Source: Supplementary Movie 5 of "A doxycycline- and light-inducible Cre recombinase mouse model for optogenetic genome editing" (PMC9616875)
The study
The authors build DiLiCre2.0, a Cre recombinase that is made only when doxycycline is given and is designed to be released into the nucleus by 405 nm violet light. They make a mouse line carrying it and image living, anaesthetised animals repeatedly.

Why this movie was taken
It is the control without violet light for the ear skin experiments. DiLiCre2.0;HrasV12-eGFP mice receive doxycycline but no 405 nm exposure. Magenta is fibrillar collagen I (second harmonic signal). Green is either DiLiCre2.0 itself, present only temporarily after doxycycline, or eGFP, made together with the oncogene HrasV12 once Cre has cut out a stop cassette. Two-photon tiled images of the same skin are taken in sessions on different days; a title card marks the session (the first reads Day -1, pre-doxycycline). White boxes 1 to 5 are randomly selected areas where fluorescence was measured; they were not illuminated. Frames within a session probably step through depth, but this is not stated. No scale bar is visible in the frames seen.

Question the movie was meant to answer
In skin given doxycycline but no violet light, is there green signal, and if so where, when and how much?

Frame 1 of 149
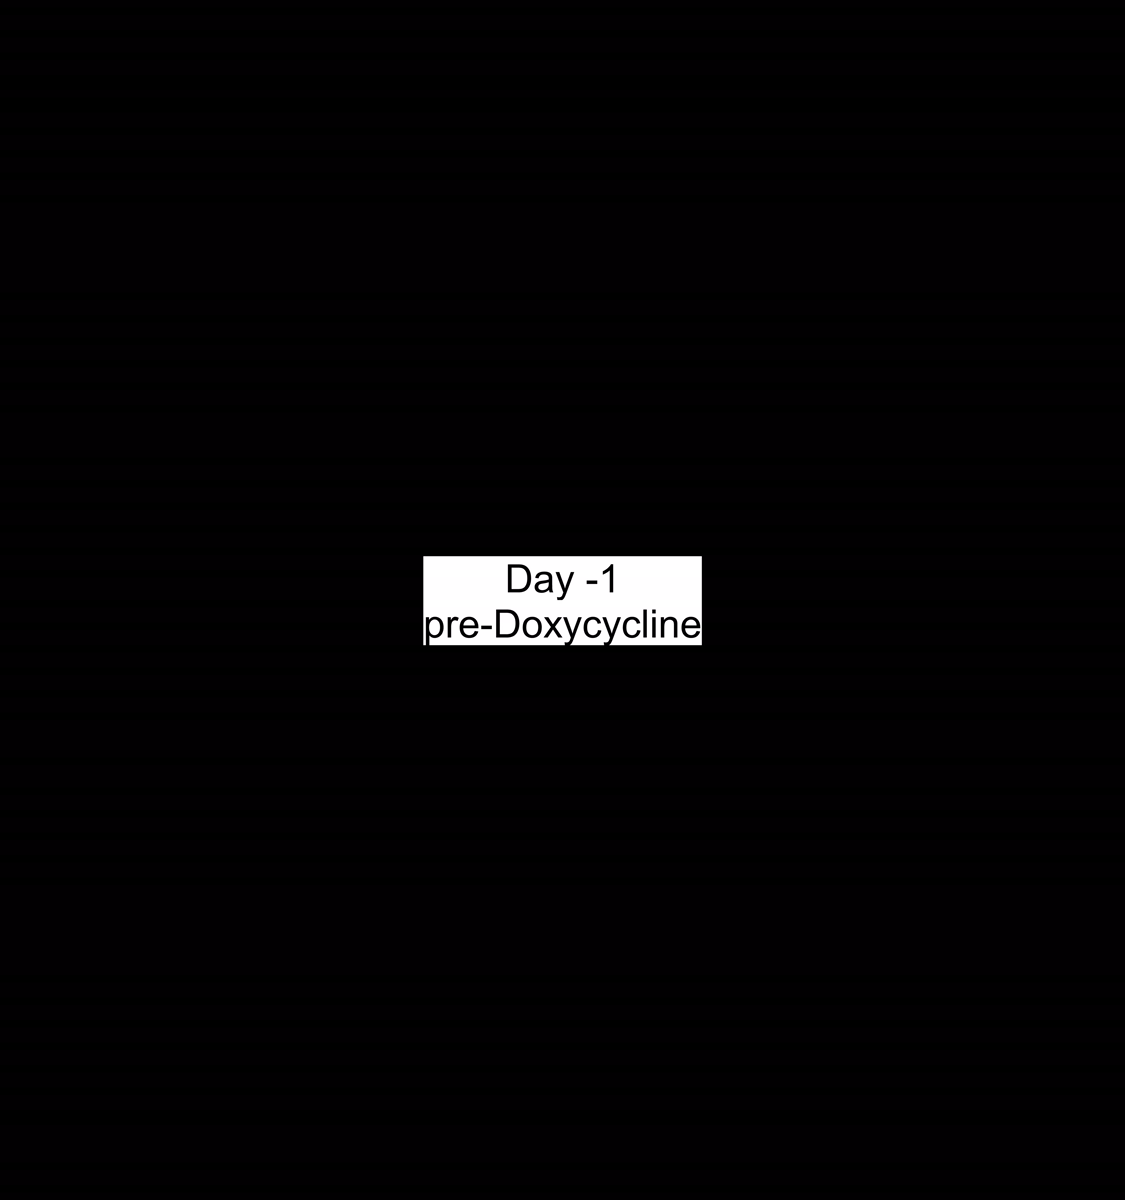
The system is the ear skin of a living mouse: a thin, constantly renewing epidermis with hair follicles and sebaceous glands, resting on a dermis whose fibroblasts have built a collagen I meshwork. The collagen fibrils produce second harmonic signal without any label, so they mark the dermis and should help find the same skin again on later days.

The skin cells carry a switch with two locks. Doxycycline should turn on production of DiLiCre2.0, which is fluorescent itself and is designed to stay out of the nucleus until violet light frees it. Cre that reaches the nucleus can cut out the stop cassette, and the cell and its descendants then make HrasV12 and eGFP permanently. This control opens only the first lock. Fluorescence that appears after doxycycline and then fades would fit DiLiCre2.0 protein being made and degraded; fluorescence that persists or expands in clones would suggest recombination without light. Both share one channel, so timing and persistence have to separate them, and hair and sebum can autofluoresce there too.

The skin is now at Day -1, before doxycycline, so the transgene should be off and the stop cassette intact. That is expectation only: this frame is a title card and shows no tissue, so baseline signal remains to be seen.

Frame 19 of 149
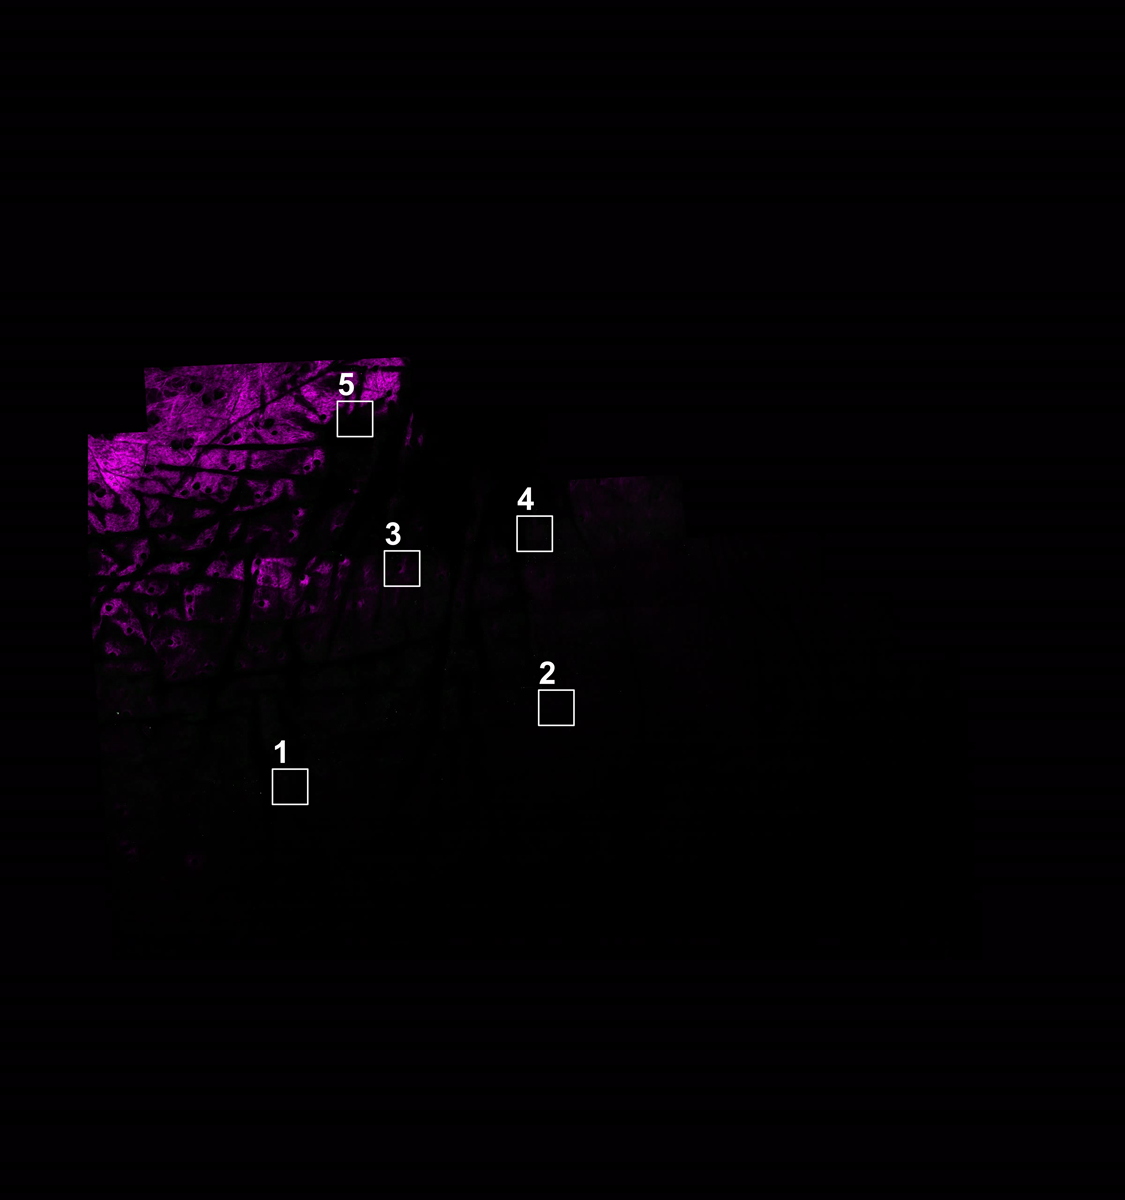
The epidermis and dermis show almost no signal in the reporter channel before doxycycline, as expected if the transgene is off and the stop cassette intact. Only a few isolated specks and a very faint background texture appear beside the collagen, more like hair, debris or weak autofluorescence than groups of expressing cells. None of the five areas shows clear signal, but most of the skin has not yet been sampled down to the dermis, so the baseline is incomplete.

The dermal collagen I network comes into view first at one edge of the ear field, then across neighbouring skin. Fibroblasts could not build a matrix within one session; the focal plane is probably moving down through curved skin and meeting the dermis there first. Round gaps in the collagen are probably hair follicles with their glands, where epithelium replaces matrix. The long, crossing dark bands are probably surface furrows, where epidermis dips into the dermis, or shadows of overlying hairs.

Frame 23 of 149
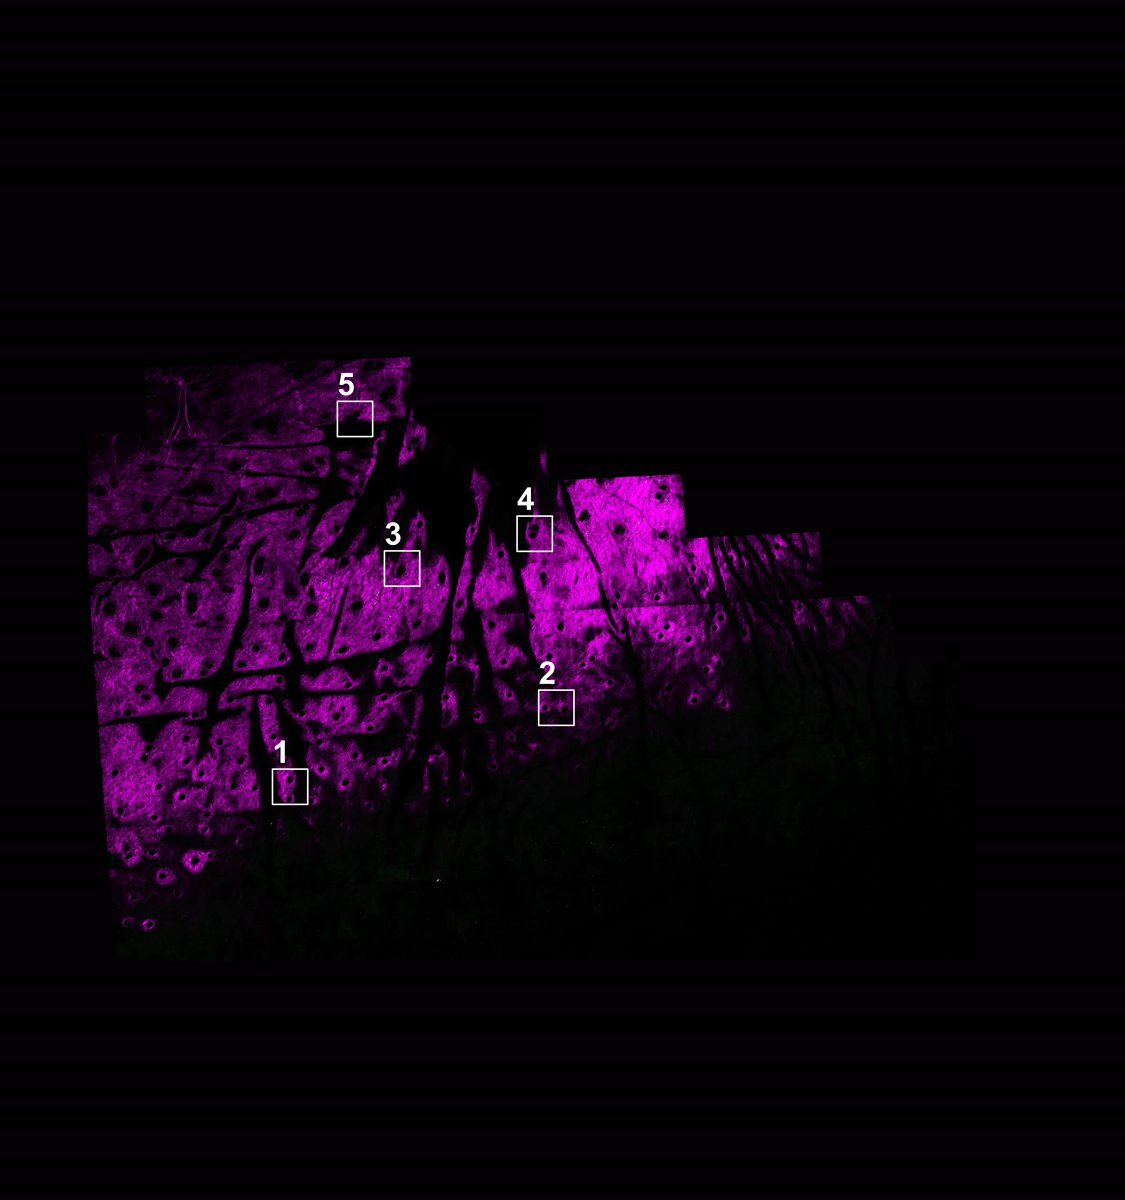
The dermis now comes into focus beneath most of the ear, and before doxycycline it holds no groups of reporter-positive cells and no signal filling the follicles. It is not empty, though: fine granules, much smaller than a follicle, glow in the reporter channel within the papillary matrix, clearest around area 3, some of them beside follicles. With the transgene expected to be off, they are probably autofluorescent. In mouse ear dermis, macrophages gather around follicles and fluoresce through NAD(P)H and FAD (PMC8093439); pigment would fit too, and leaky expression is not excluded. All five areas now contain at least some collagen, and none contains distinct reporter-positive cells. The very faint, diffuse haze lies where the plane has not yet reached collagen, so it is probably epidermal autofluorescence from keratin or NAD(P)H.

The hair follicles stand out as round, collagen-free holes. In the most recently reached skin, collagen rings appear around them before the matrix between them fills in, suggesting that the dermis rises slightly around each follicle or is denser in its sheath. Many dark bands narrow as the dermis fills in, and some fade, which favours furrows that taper with depth over hair shadows, at least for those. Collagen dims where it was reached first, probably because the plane is now deeper there, not because matrix is lost.

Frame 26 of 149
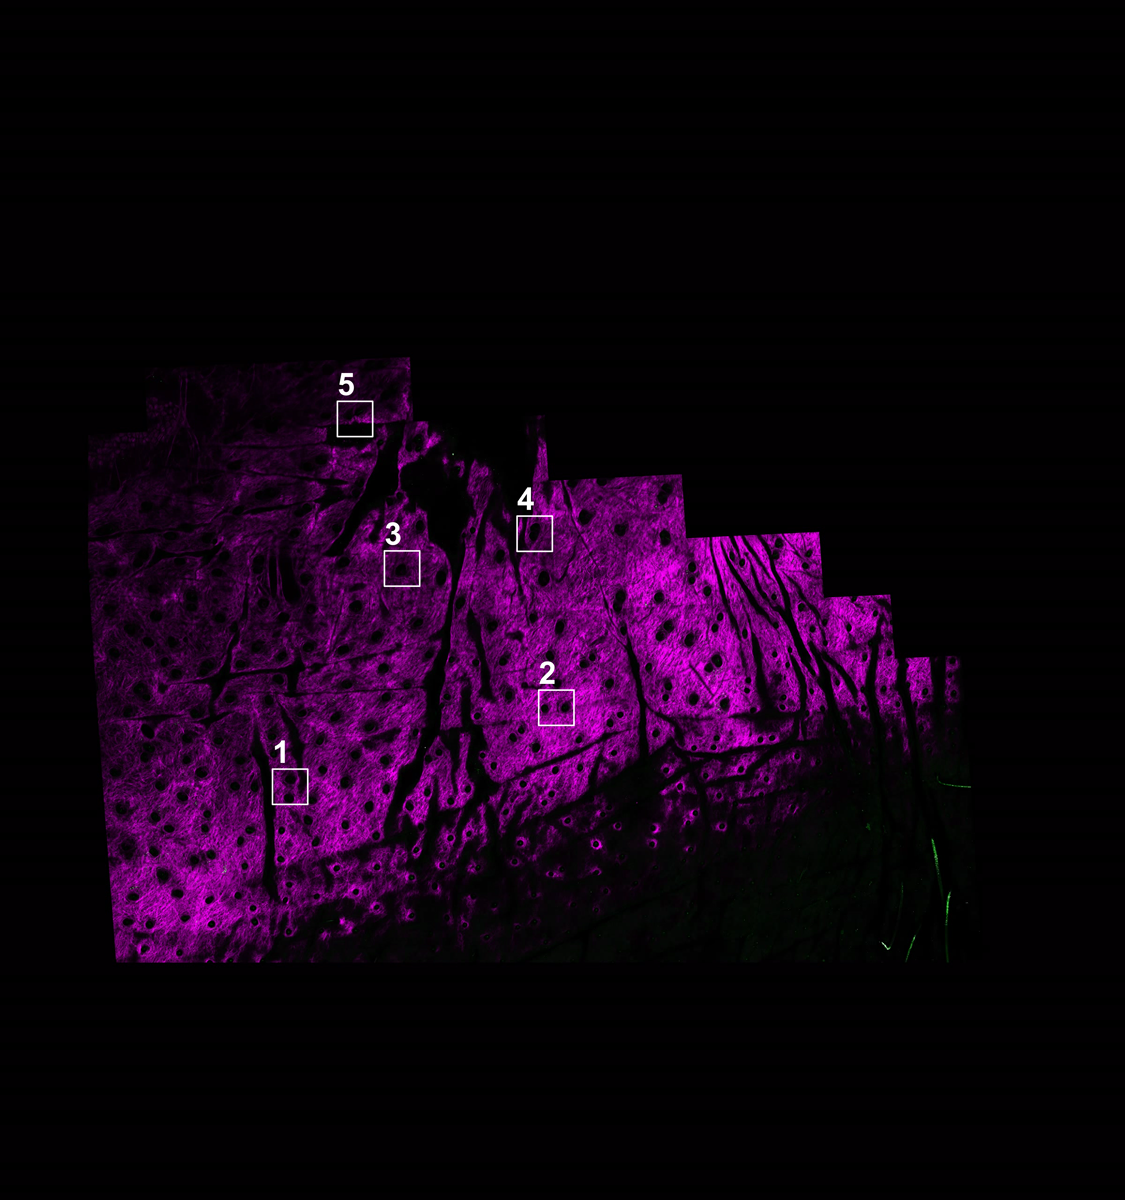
Before doxycycline, the skin shows bright reporter-channel signal of two kinds, and neither is probably transgene expression. A few thin, straight or gently bent filaments appear at the edge of the ear field where the plane has not yet reached dermis. They are long and smooth, unlike keratinocytes or clones, and are best explained by autofluorescent hair shafts lying on the skin. In the dermis, the fine granules are now most numerous, clustered in the matrix between and beyond areas 4 and 2, several close to follicles. Together they set the baseline that later sessions must not mistake for DiLiCre2.0 or eGFP. All five areas still lack distinct reporter-positive cells.

The follicles change with depth: several, including the pair in area 2, go from small holes rimmed by collagen to wider gaps in continuous matrix. This probably reflects the follicle broadening toward its sebaceous glands, though those glands show no obvious autofluorescence here. Collagen rings again lead the newly reached dermis, supporting matrix that rises or is denser around follicles. Some furrows close while others persist, so the latter may be deeper folds or hair shadows.

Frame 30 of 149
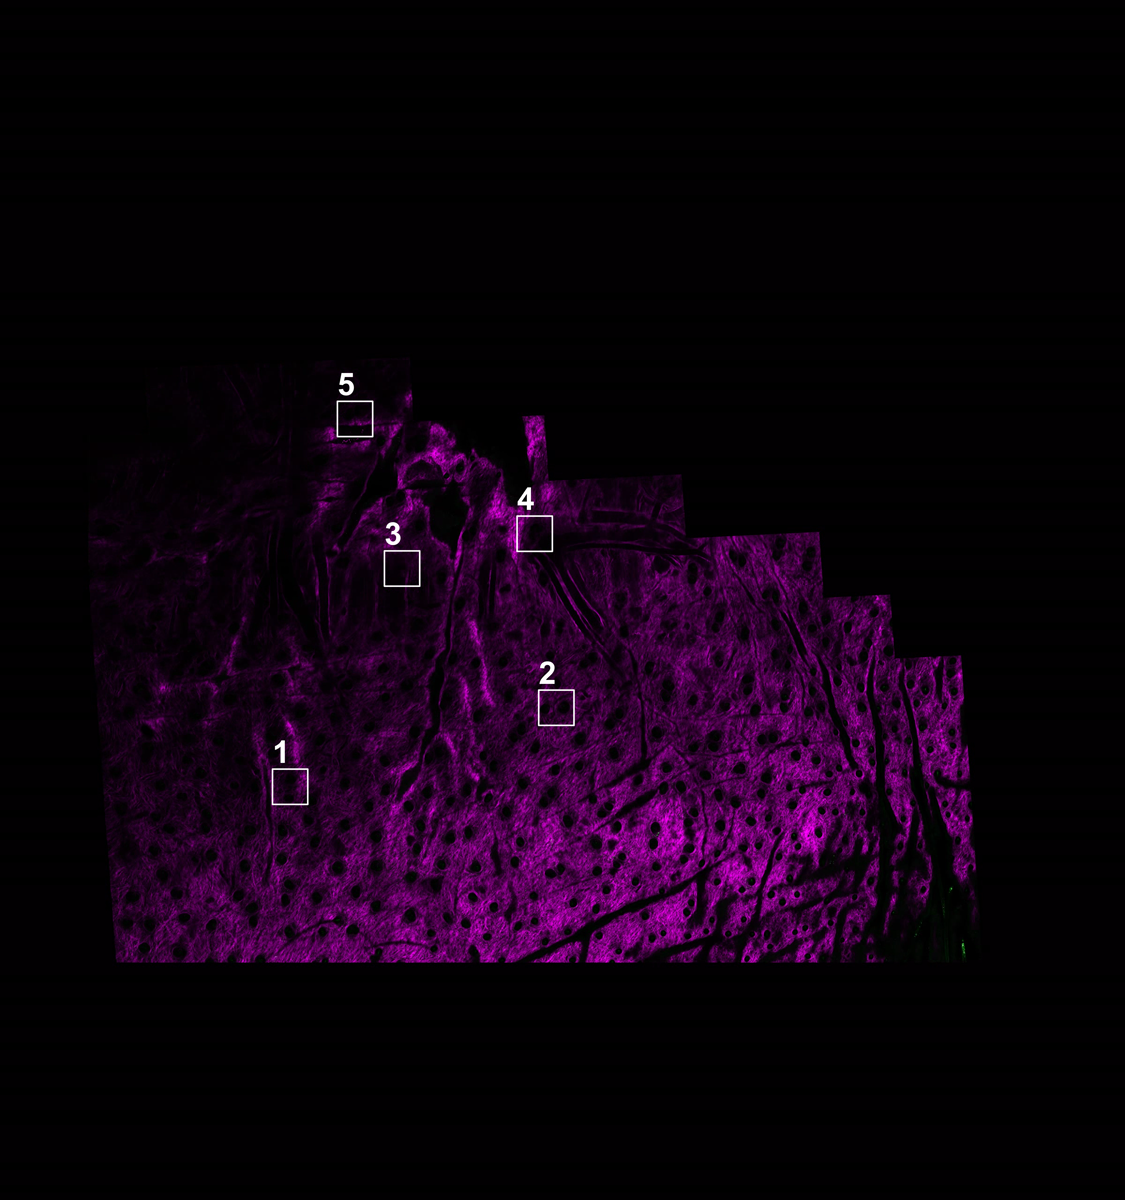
Before doxycycline, the dermis shows no clone or cell group in the reporter channel as its deeper layers come into view, and all five areas remain negative. The dermal granules thin out with depth, so they belong mainly to the superficial dermis. Deep collagen is now dim, probably from scattering and absorption in overlying tissue, so weak deep reporter signal could be missed. The autofluorescent filaments vanish as collagen replaces them, except for traces at the last edge where dermis has not been reached, supporting hairs lying on the surface.

New long, collagen-poor channels appear beside area 4 and sharpen with depth, some running in parallel with thin collagen walls between them. They are probably blood vessels, perhaps artery-vein pairs with nerves, as run together in mouse ear dermis; without a vessel or nerve label this stays a guess.

Other dark bands do the reverse: several between areas 2 and 3 narrow, and bright collagen fills parts of them while neighbouring matrix dims. That fits furrows whose floors are dermis lying lower than the skin around them, and argues against hair shadows there.

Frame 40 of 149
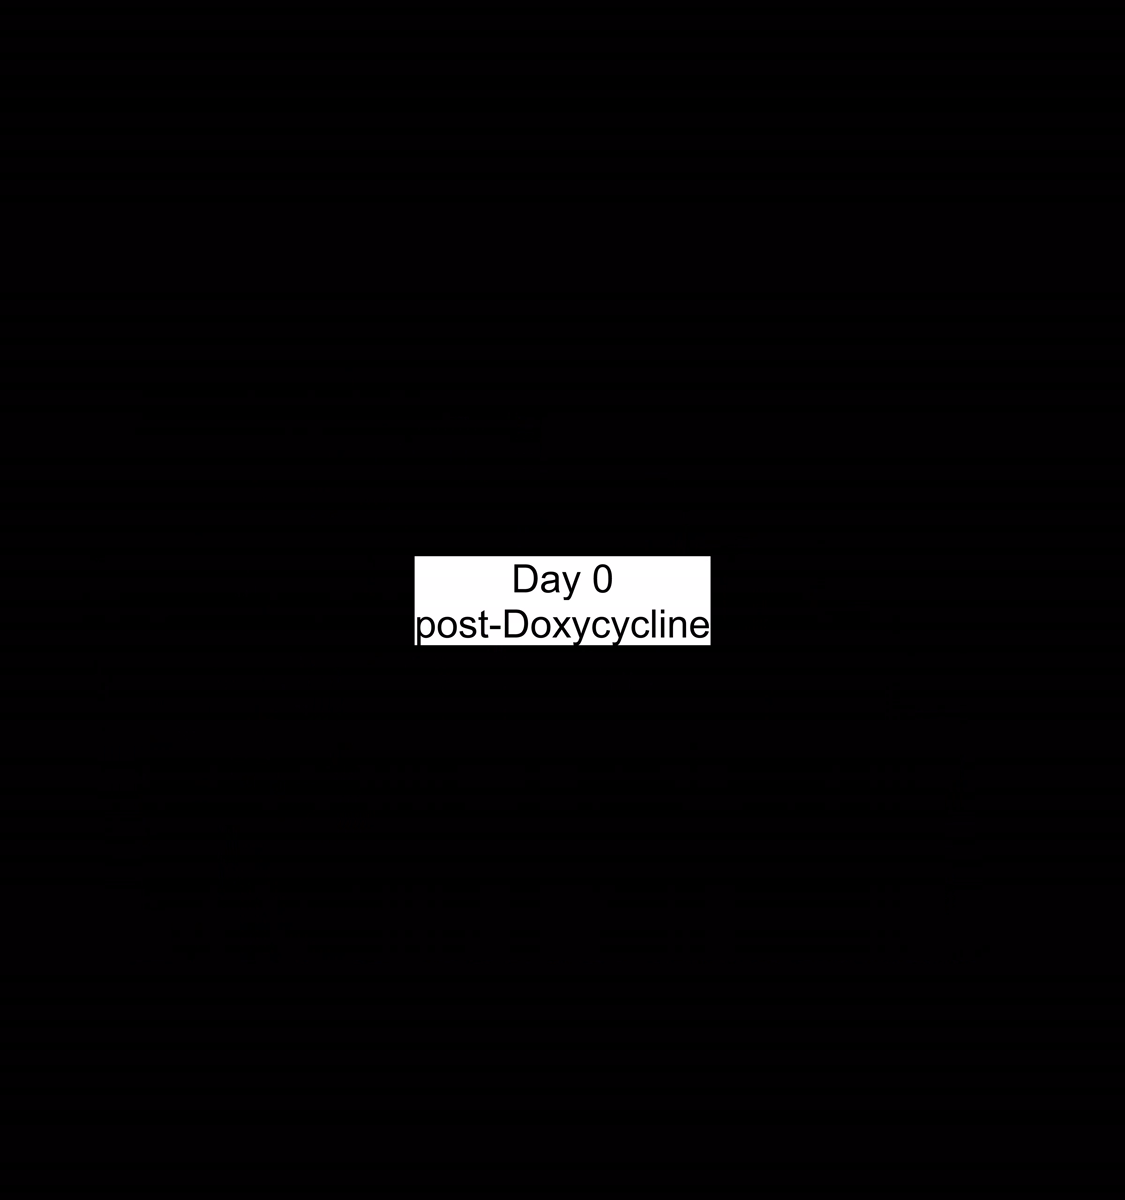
The skin passes from its untreated state to its post-doxycycline state between sessions, so the first lock should now be open. In Tet-On systems generally, doxycycline lets a transactivator bind the promoter, and DiLiCre2.0 should now be accumulating in the cytoplasm of responsive cells. That is expectation: Day 0 has so far shown only its title card.

The untreated skin ended its session without any epidermal clone or reporter-filled follicle, in the five areas or elsewhere; the dermal granules faded out with depth and only the hair-like trace at the edge lingered briefly. The baseline is therefore low but not blank: very faint haze, hairs and fine dermal granules were all there before doxycycline, and weak signal in the deepest planes could have been lost.

Collagen faded across most of the dermis but lasted longest along the branching furrow floors and in a patch among areas 3, 4 and 5, where matrix filled a previously empty gap. This supports the earlier reading of low-lying dermis, reached late and with less tissue above it. The vessel-like channels near area 4 faded with their surrounding matrix, leaving their identity unresolved.

